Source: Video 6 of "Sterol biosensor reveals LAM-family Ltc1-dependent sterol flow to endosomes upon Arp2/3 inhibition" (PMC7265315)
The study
The authors express a genetically encoded sterol biosensor in living fission yeast (Schizosaccharomyces pombe) and ask where sterol-rich membranes are and what controls their distribution, testing among other things deletions of genes for predicted lipid transfer proteins.

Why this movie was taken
It shows cells lacking ltc1, which encodes a predicted LAM/StARkin-family lipid transfer protein, during interphase (vegetative) growth; per the caption no drug is added. The cells express mCherry-D4H, which binds membranes with a high sterol content (about 20 mol% or more). Single channel, single panel, spinning-disk confocal; the frames appear to be shown in inverted grey, so darker means more signal. Two cells are in view. The caption gives a 1,200-fold speed-up, with timing from when cells were placed on the agarose pad. The printed min:sec clock starts at 04:00 and reads 00:00 in the last frame, probably because it wraps at 60 min (about 2 min per frame; inferred). No scale bar is visible. A companion movie shows the same mutant with a drug; identification rests on file name and caption.

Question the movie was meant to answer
How is the D4H signal distributed in ltc1Δ cells during growth, and does it change over time?

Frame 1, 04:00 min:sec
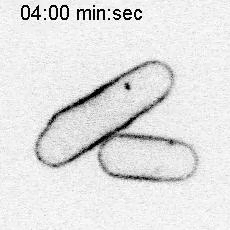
Fission yeast cells are rods that elongate at their poles, with exocytosis delivering membrane there and actin-dependent endocytosis retrieving it. Their main sterol, ergosterol, is made in the ER but concentrated in the plasma membrane, so its distribution depends on vesicle traffic and on transfer proteins that move lipids between membranes. LAM-family proteins in other yeasts act at ER–plasma membrane contacts and carry sterol back to the ER (PMC7760575). According to the caption these cells lack one, Ltc1, and received no drug; but the captions and files of this movie set do not all match, so the untreated state is not certain. Because mCherry-D4H is made in the cytosol, it reports sterol exposed on the cytosolic faces of membranes above its binding threshold, rather than total sterol.

At this point both cells hold most of their accessible sterol at the plasma membrane. D4H is strongest along the sides, especially midway along the longer cell, and weaker at the rounded poles, whereas wild-type cells are reported to enrich it at growing tips and division sites. Losing Ltc1 probably lets sterol build up along the sides, where cortical ER is abundant, though there is no wild-type control here. The interior is nearly unlabelled except for one bright punctum in the longer cell, possibly an endosome or a membrane invagination. The shorter cell has the same pattern but less signal, and neither cell has a septum, consistent with interphase.

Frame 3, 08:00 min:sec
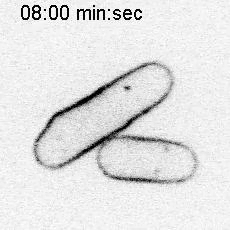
Over these four minutes both cells keep their accessible sterol along the sides of the plasma membrane. D4H stays strongest midway along the longer cell and weaker at the poles. Free lateral mixing would tend to even out such a difference, so lipid diffusion is probably slow here or the pattern is being renewed by local delivery and removal. Neither cell has visibly elongated, but growth over this interval would be only a fraction of a micrometre.

The punctum inside the longer cell barely moves and looks smaller and fainter by 08:00. Actin-patch endocytic vesicles typically last tens of seconds, so a longer-lived endosome or a membrane invagination fits better. It may be losing sterol or drifting out of the confocal plane. In the shorter cell, faint internal spots appear from one time point to the next, perhaps small endosomes passing through the plane. The cells therefore hold little detectable sterol internally, with no sustained shift inward from the surface.

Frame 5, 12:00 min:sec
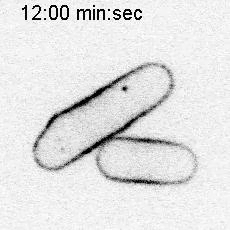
Both cells are maintaining the same surface pattern, with accessible sterol concentrated along the sides and sparse at the poles, so the lateral enrichment has now lasted at least eight minutes. In the shorter cell, D4H looks slightly more concentrated midway along both sides by 12:00. That could be early sterol build-up there, but a small focus change could do the same. Where the two cells touch, part of the strong signal is simply two membranes lying together.

The longer cell's punctum persists and is compact and intense again at 12:00, after shifting only slightly toward the cell middle. This argues against the earlier suggestion that it was losing sterol; its dimming was more likely movement through the focal plane. Its persistence still favours a slow endosome or a membrane invagination. Faint spots come and go elsewhere, now near one pole of the longer cell, while those in the shorter cell have disappeared, so there is still no sustained internal accumulation.

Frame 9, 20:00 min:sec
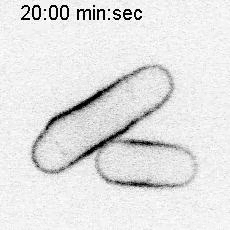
Both cells keep accessible sterol enriched along their sides, so the pattern has now lasted at least 16 minutes, longer than expected for a passing fluctuation. In the longer cell, strong D4H labelling now ends more distinctly at the shoulder near one pole, where the plasma membrane beyond is paler. The shoulder may be a scar from an earlier division, with newer, less sterol-rich membrane beyond it, but this is a guess. In the shorter cell, the side membrane nearest the contact has faded while mid-side labelling remains, modestly supporting the earlier suggestion of a tightening central zone. Any pole growth is too small to separate from drift.

The longer cell's compact punctum is gone by 14:00. Faint, diffuse signal lingers nearby through 18:00 and is barely detectable by 20:00. The compartment may have left the focal plane, broken up, or lost enough exposed sterol to release D4H. No internal pool replaces it, and still no septum has formed.

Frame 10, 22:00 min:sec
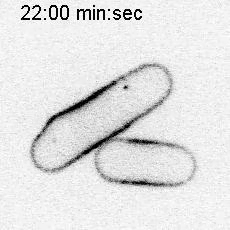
Both cells still hold most of their accessible sterol along their sides, now for 18 minutes. In the longer cell, the strong D4H zone on the side away from its neighbour now stops more abruptly on the way to the pole opposite the shoulder. The shorter cell keeps a distinct mid-side zone on both flanks. Sterol may be retained centrally while polar traffic keeps the ends poorer, but a small focus change could also sharpen these edges. The drop in signal at the shoulder, by contrast, is less clear than at 20:00, which weakens the earlier guess of a boundary with newer membrane.

A compact, intense punctum has appeared inside the longer cell, a short distance beneath the side membrane near that sharper edge. It was absent two minutes ago, so an endosome has probably moved into the focal plane or gained enough exposed sterol to bind D4H. A single frame cannot show whether it came from the nearby membrane. The rest of the cytoplasm remains nearly unlabelled.

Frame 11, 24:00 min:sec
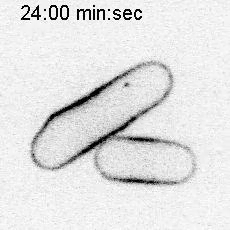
Both cells continue to hold accessible sterol along their sides, now for 20 minutes, with the poles still weakly labelled. In the longer cell, D4H on the side away from its neighbour now tapers gradually toward the pole instead of stopping sharply. The abrupt edge noted at 22:00 was therefore probably a passing fluctuation or focus effect rather than a stable boundary. The shorter cell's mid-side zones persist on both flanks, which fits a pattern that is maintained centrally, though whether by slow mixing or continual renewal remains open.

The longer cell's punctum is still present and has kept its place relative to the nearby membrane, because its small displacement matches the drift of the whole cell. It is fainter and slightly less compact, so it has probably shifted in focus or lost some exposed sterol. Staying in place for two minutes favours a slow or tethered endosome over a rapidly moving vesicle. The cytoplasm otherwise remains nearly unlabelled.

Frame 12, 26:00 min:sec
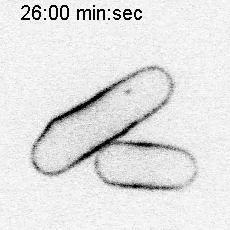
Both cells still keep accessible sterol along their sides, with the poles weakly labelled, but after 22 minutes the pattern is no longer the one they started with. In the longer cell, the neighbour-facing membrane toward the pole nearer the punctum has lost roughly 15% of its D4H while the middle has kept its own. The shorter cell's mid-side zones are stronger than at 04:00, by about 40% on the upper flank and 15% on the lower. Accessible sterol is therefore concentrating toward mid-cell. On the longer cell's neighbour-facing side, strong D4H now ends in a fairly clear step toward the punctum-side pole. A softer version was already present at 24:00, so this edge may be a real limit to the sterol-rich zone. At the shoulder near the other pole, labelling continues around the bend, further weakening the idea of a boundary with newer membrane there.

The longer cell's punctum is fainter and more diffuse for a second time point, and sits slightly deeper beneath the side membrane once whole-cell drift is allowed for. The endosome is probably leaving the focal plane or losing exposed sterol. Its slow movement over four minutes still argues against a short-lived endocytic vesicle, and no other internal pool appears as it fades.

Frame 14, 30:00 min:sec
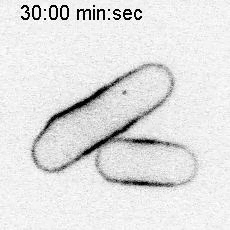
Both cells are concentrating accessible sterol into their mid-side membrane. On the longer cell's neighbour-facing side, the strong D4H zone still ends at about the same place toward the punctum-side pole, though the step is slightly softer, and its other end, toward the shoulder-side pole, has become steeper. Fixed limits with growing contrast point to a real central sterol-rich domain, although overlap with the neighbour adds to the signal at the contact. The shorter cell's mid-side zones, nearly opposite each other, are now about 50% and 25% stronger than at 04:00, while its far pole stays very faint, so the central build-up suggested earlier is real in this cell. The pole membranes have not gained signal, so general brightening does not explain it.

The longer cell's punctum is compact again, so its earlier blurring was probably a focus change rather than sterol loss. Allowing for whole-cell drift, it moved deeper and toward the cell middle by 28:00, then held its place. That step followed by a pause fits an endosome moving intermittently, and makes continued attachment to the plasma membrane less likely. It remains the only distinct internal sterol-rich compartment visible.

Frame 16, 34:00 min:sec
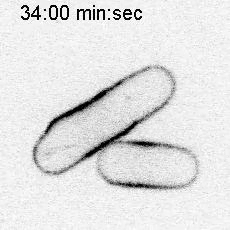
Both cells are still holding accessible sterol along their sides, and the pattern has drifted rather than held steady over 30 minutes. In the longer cell, the middle of each flank now carries about twice the D4H of the membrane farther along toward the pole, compared with 1.5 to 1.8 times at 04:00. On the neighbour-facing side, the step toward the punctum-side pole has sharpened slightly at the same place relative to the cell, supporting a real edge to the central sterol-rich domain. The shorter cell's mid-side zones keep their earlier gain, with no clear further rise since 30:00.

The longer cell's punctum stayed compact and in place through 32:00, then was barely visible and slightly deeper by 34:00. It had faded and recovered before, so the endosome has probably left the focal plane again, though sterol loss remains possible. At 34:00 a faint, thin line also appears lengthwise inside the cell near the shoulder-side pole, clear of the background along its length. This might be a sterol-containing tubule, a deep fold of the plasma membrane or a vesicle blurred by fast movement along the cytoskeleton; one appearance cannot separate these.

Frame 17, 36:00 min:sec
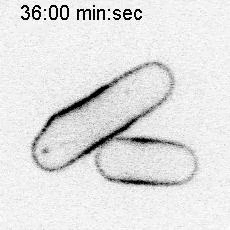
Both cells still hold most of their accessible sterol along their sides, and the longer cell's mid-flank zones are still gaining contrast. On the side away from its neighbour, D4H rises a little in the zone and falls beyond it toward the pole nearer the old punctum, so strong labelling stops more abruptly there. The neighbour-facing edge looks slightly softer at the same position, a fluctuation on top of the slower trend. In the shorter cell, the mid-side zones are as strong as at any time so far.

A small, compact punctum now lies just inside the longer cell's shoulder-side pole. Allowing for whole-cell drift, it sits at the pole-proximal end of the line seen at 34:00, where there was then only a faint spot. The line itself is still present on the same path, a little weaker. An endosome may have come into focus beside the line, travelled along it, or formed as a tubule or membrane fold swelled at its end; the arrival was not captured. The older punctum is barely detectable at its former place, so the new one is probably a separate compartment.

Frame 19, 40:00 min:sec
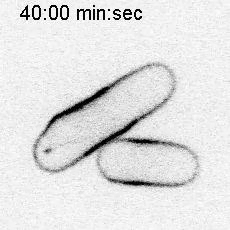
Both cells still hold most of their accessible sterol along their sides, with the poles weakly labelled. The surface changes little within these four minutes, but it keeps the ground gained earlier: in the longer cell the mid-flank D4H on the side away from the neighbour is about 17% above its level at 04:00, and the membrane beyond each zone is paler. The shorter cell's mid-side zones also remain well above their starting level. The central pattern is therefore slowly intensifying rather than merely being maintained.

The longer cell's pole punctum is absent at 38:00 but back by 40:00, stronger and at the same place once drift is allowed for. The thin line that runs from near it toward the cell middle stays faintly visible throughout, including at 38:00 when the punctum is missing. The line is therefore the steadier structure, and the punctum comes and goes at its end. A tubule or deep membrane fold with a swollen end that moves through the focal plane would fit, as would a separate endosome visiting that site. Alignment along a microtubule is possible, but none is labelled here.

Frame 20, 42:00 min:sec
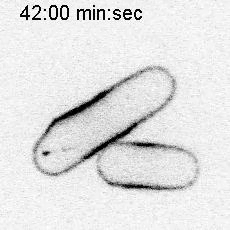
Both cells still hold most of their accessible sterol along their sides, and the longer cell's zones are becoming more sharply set off. On the side away from the neighbour, mid-flank D4H is now about 2.4 times that of the membrane beyond it, up from about 1.8 at 04:00, and the zone has begun to pull back from the shoulder, leaving it about a tenth shorter. On the neighbour-facing side both ends stay where they were but have steepened. Sterol seems to be gathering in the mid-flank membrane while the membrane next to it loses accessible sterol. The shorter cell's mid-side zones persist.

The longer cell's pole punctum is more intense and slightly elongated, and sits a little closer to the pole. The compartment has probably come into better focus, though it may also have gained exposed sterol. The faint line toward the cell middle is now interrupted, with one brighter short segment on the same path and perhaps a stub beside the punctum. A tubule or fold undulating through the focal plane could look broken like this, but so could one that has fragmented or a separate small compartment. The recurring alignment still favours related membranes, but their continuity is uncertain.

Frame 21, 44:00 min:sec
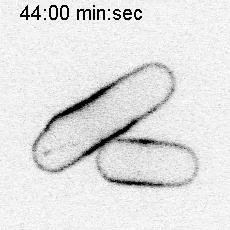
Both cells still hold most of their accessible sterol along their sides. The longer cell's strong D4H zones keep the limits they had at 42:00 and remain clearly stronger than at the start, by about 20% on the flank away from the neighbour, with paler membrane beyond them. In the shorter cell, labelling on the upper flank reaches a little further toward the contact, a change no larger than earlier fluctuations. Over two minutes the surface hardly changes, but it does not return toward its starting pattern.

Inside the longer cell, the pole compartment has faded sharply from a compact, intense punctum to a faint, slightly elongated smear, shifted slightly away from the pole. The bright segment on the path toward the cell middle has dimmed, but the faint line it belonged to is still there, as it was when the punctum vanished at 38:00. The punctum therefore changes far more than the line, which makes fragmentation at 42:00 less necessary to invoke. Movement of the compartment out of the focal plane is the simplest explanation; loss of exposed sterol, releasing D4H, remains possible. No other internal compartment gains signal as this one fades.

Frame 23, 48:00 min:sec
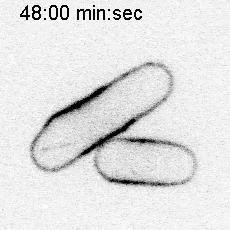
Both cells keep most of their accessible sterol along their sides. On the longer cell's neighbour-facing side, the edge toward the pole away from the shoulder stays sharp at the same place relative to the cell, about twice as steep as at 04:00. The membrane beyond it is now about a fifth paler than at the start, while the zone itself is stronger. The central domain is therefore fixed in place but gaining contrast, with no net spread toward the poles.

The longer cell's pole compartment regains a compact, intense D4H signal at 46:00, at nearly its previous place, then fades almost completely by 48:00. Such quick recovery makes lasting sterol loss at 44:00 unlikely and favours movement through the focal plane. As the punctum fades, the lengthwise line becomes clearer, running from near its position toward the cell middle, perhaps with a small gap. Its presence on this path at every time point since 34:00 supports a persistent tubule, membrane fold or row of small compartments. Line and punctum do not fade together, so they need not be one rigid structure; a flexible tubule or separate membranes on a shared track would both fit.

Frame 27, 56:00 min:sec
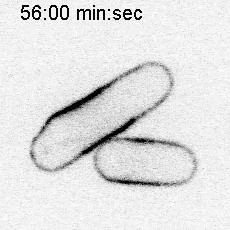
Both cells keep their sterol-rich side membranes, and in the longer cell these are still gaining contrast. On the neighbour-facing side the zone keeps both ends, strengthens clear of the contact and becomes more sharply bounded. On the opposite side the zone has retreated further from the shoulder, so labelling there no longer reaches around the bend as strongly. Mid-side zones persist in the shorter cell, with no net spread into the interior. Concentration without spread means that sterol accumulates in, or membrane folds pile up at, the mid-flank faster than lateral mixing disperses it.

The longer cell's pole punctum is intense at 50:00, faint at 52:00, intense and slightly elongated at 54:00, and almost gone by 56:00. It returns each time to nearly the same place, which favours one loosely anchored endosome or membrane fold moving through the focal plane over a series of new vesicles. Repeated gain and loss of exposed sterol is less likely but not excluded, and two-minute sampling cannot reveal the true rhythm. The faint line toward the cell middle persists at all four times, weakest at 56:00, so it does not blink with the punctum. Shared alignment suggests related membranes, but a gap leaves their continuity unproven.

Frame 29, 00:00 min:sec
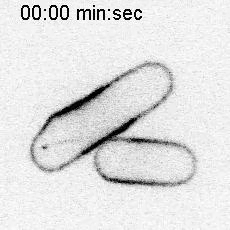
Both cells end the movie, at about 60 min if the clock has wrapped, with most of their accessible sterol still along the sides and pale poles. This is not a steady state. In the longer cell, mid-flank D4H has risen by roughly 15 to 25% while the membrane just beyond has lost about 13 to 26%, so the zones are stronger and sharply bounded. The shorter cell's mid-side zones end about a quarter stronger than they began, after a higher peak on the upper flank near 36:00. Accessible sterol or folded membrane therefore accumulates mid-flank, with no lasting shift to the poles or interior. The longer cell has lengthened by only about 2% and the shorter one not measurably, whereas a cell in the wild-type growth movie lengthens by about 20% in the same time. These cells have therefore nearly stopped growing, which is unexpected for untreated growth.

In the longer cell, the pole compartment is still faint at 58:00, then compact and intense again by the last frame, close to its earlier place. The thin lengthwise line is present at both times and clearer in the last frame, still separated from the punctum by a gap. This supports a persistent, loosely anchored compartment beside a lasting tubule or membrane fold, though their connection remains unproven. Neither cell has formed a septum.

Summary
Fission yeast make ergosterol in the ER and concentrate it in the plasma membrane, where vesicle delivery, endocytic retrieval and lipid transfer proteins set its distribution. The cells, captioned ltc1Δ, keep D4H-accessible sterol mainly along their sides, with paler poles, from 04:00 to the final 00:00 frame (probably 60 min). Within that layout the pattern intensifies. In the longer cell, D4H first tapers toward the poles, then from about 20:00 gathers into stronger, more sharply bounded mid-flank zones. Mid-flank D4H ends 15 to 25% higher and the membrane just beyond 13 to 26% lower. The shorter cell's mid-side zones strengthen until about 36:00, then partly fall back on one flank, ending about a quarter above the start.

Internally, the longer cell shows one punctum early, a compact punctum in the same region from 22:00 to 32:00, and a compartment near the shoulder-side pole that comes and goes from 36:00. A faint lengthwise line beside it persists from 34:00 to the end. Neither cell forms a septum, and the longer cell lengthens only about 2%.

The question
D4H is mainly at the plasma membrane, strongest midway along the sides and weak at the poles, with only sparse internal puncta. It does change over time: it concentrates mid-flank, as 04:00 compared with 42:00 and 00:00 shows, without moving lastingly to the poles or interior. The brightest membrane saturates the display, so the gain is a lower limit, and touching membranes add signal at the contact.

Whether this is untreated growth is doubtful. In the wild-type growth movie one cell lengthens about 20% in the same time. In the file numbered Video 5, whose content does not match its caption, side-enriched cells elongate and one divides. File 7 holds a two-marker, one-second-interval movie that fits caption 5, so files 5 to 7 may be shifted by one and this may be the CK-666 movie of ltc1Δ. That is an inference from content. In the wild-type CK-666 movie, D4H moves to many internal puncta by about 30 to 40 min; here it does not. If the drug was present, that difference would fit a need for Ltc1 to move sterol inward, as other work reports for fission yeast and for Lam2/4 in budding yeast (PMC12705765).

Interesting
The longer cell's side zones sharpen over the hour. Sterol may be retained there because it cannot be returned to the ER, or membrane folds may thicken the signal. In budding yeast lacking Lam2/4, Arp2/3 inhibition produces transient plasma membrane invaginations (PMC12705765). I am sure of the sharpening, but not of the cause. Three-dimensional imaging, electron microscopy, and eisosome and cortical ER markers would help separate these.

Both cells have almost stopped growing. Drug treatment would explain this, but stress or light damage could too. The original file labels, or untreated and CK-666-treated ltc1Δ cells imaged side by side with an actin-patch marker, would settle it.

The punctum near the shoulder-side pole blinks while the line beside it persists. They could be a tubular endosome, a deep membrane invagination, or separate compartments on a microtubule. Rapid z-stacks with endosomal, plasma membrane and tubulin markers would distinguish these.

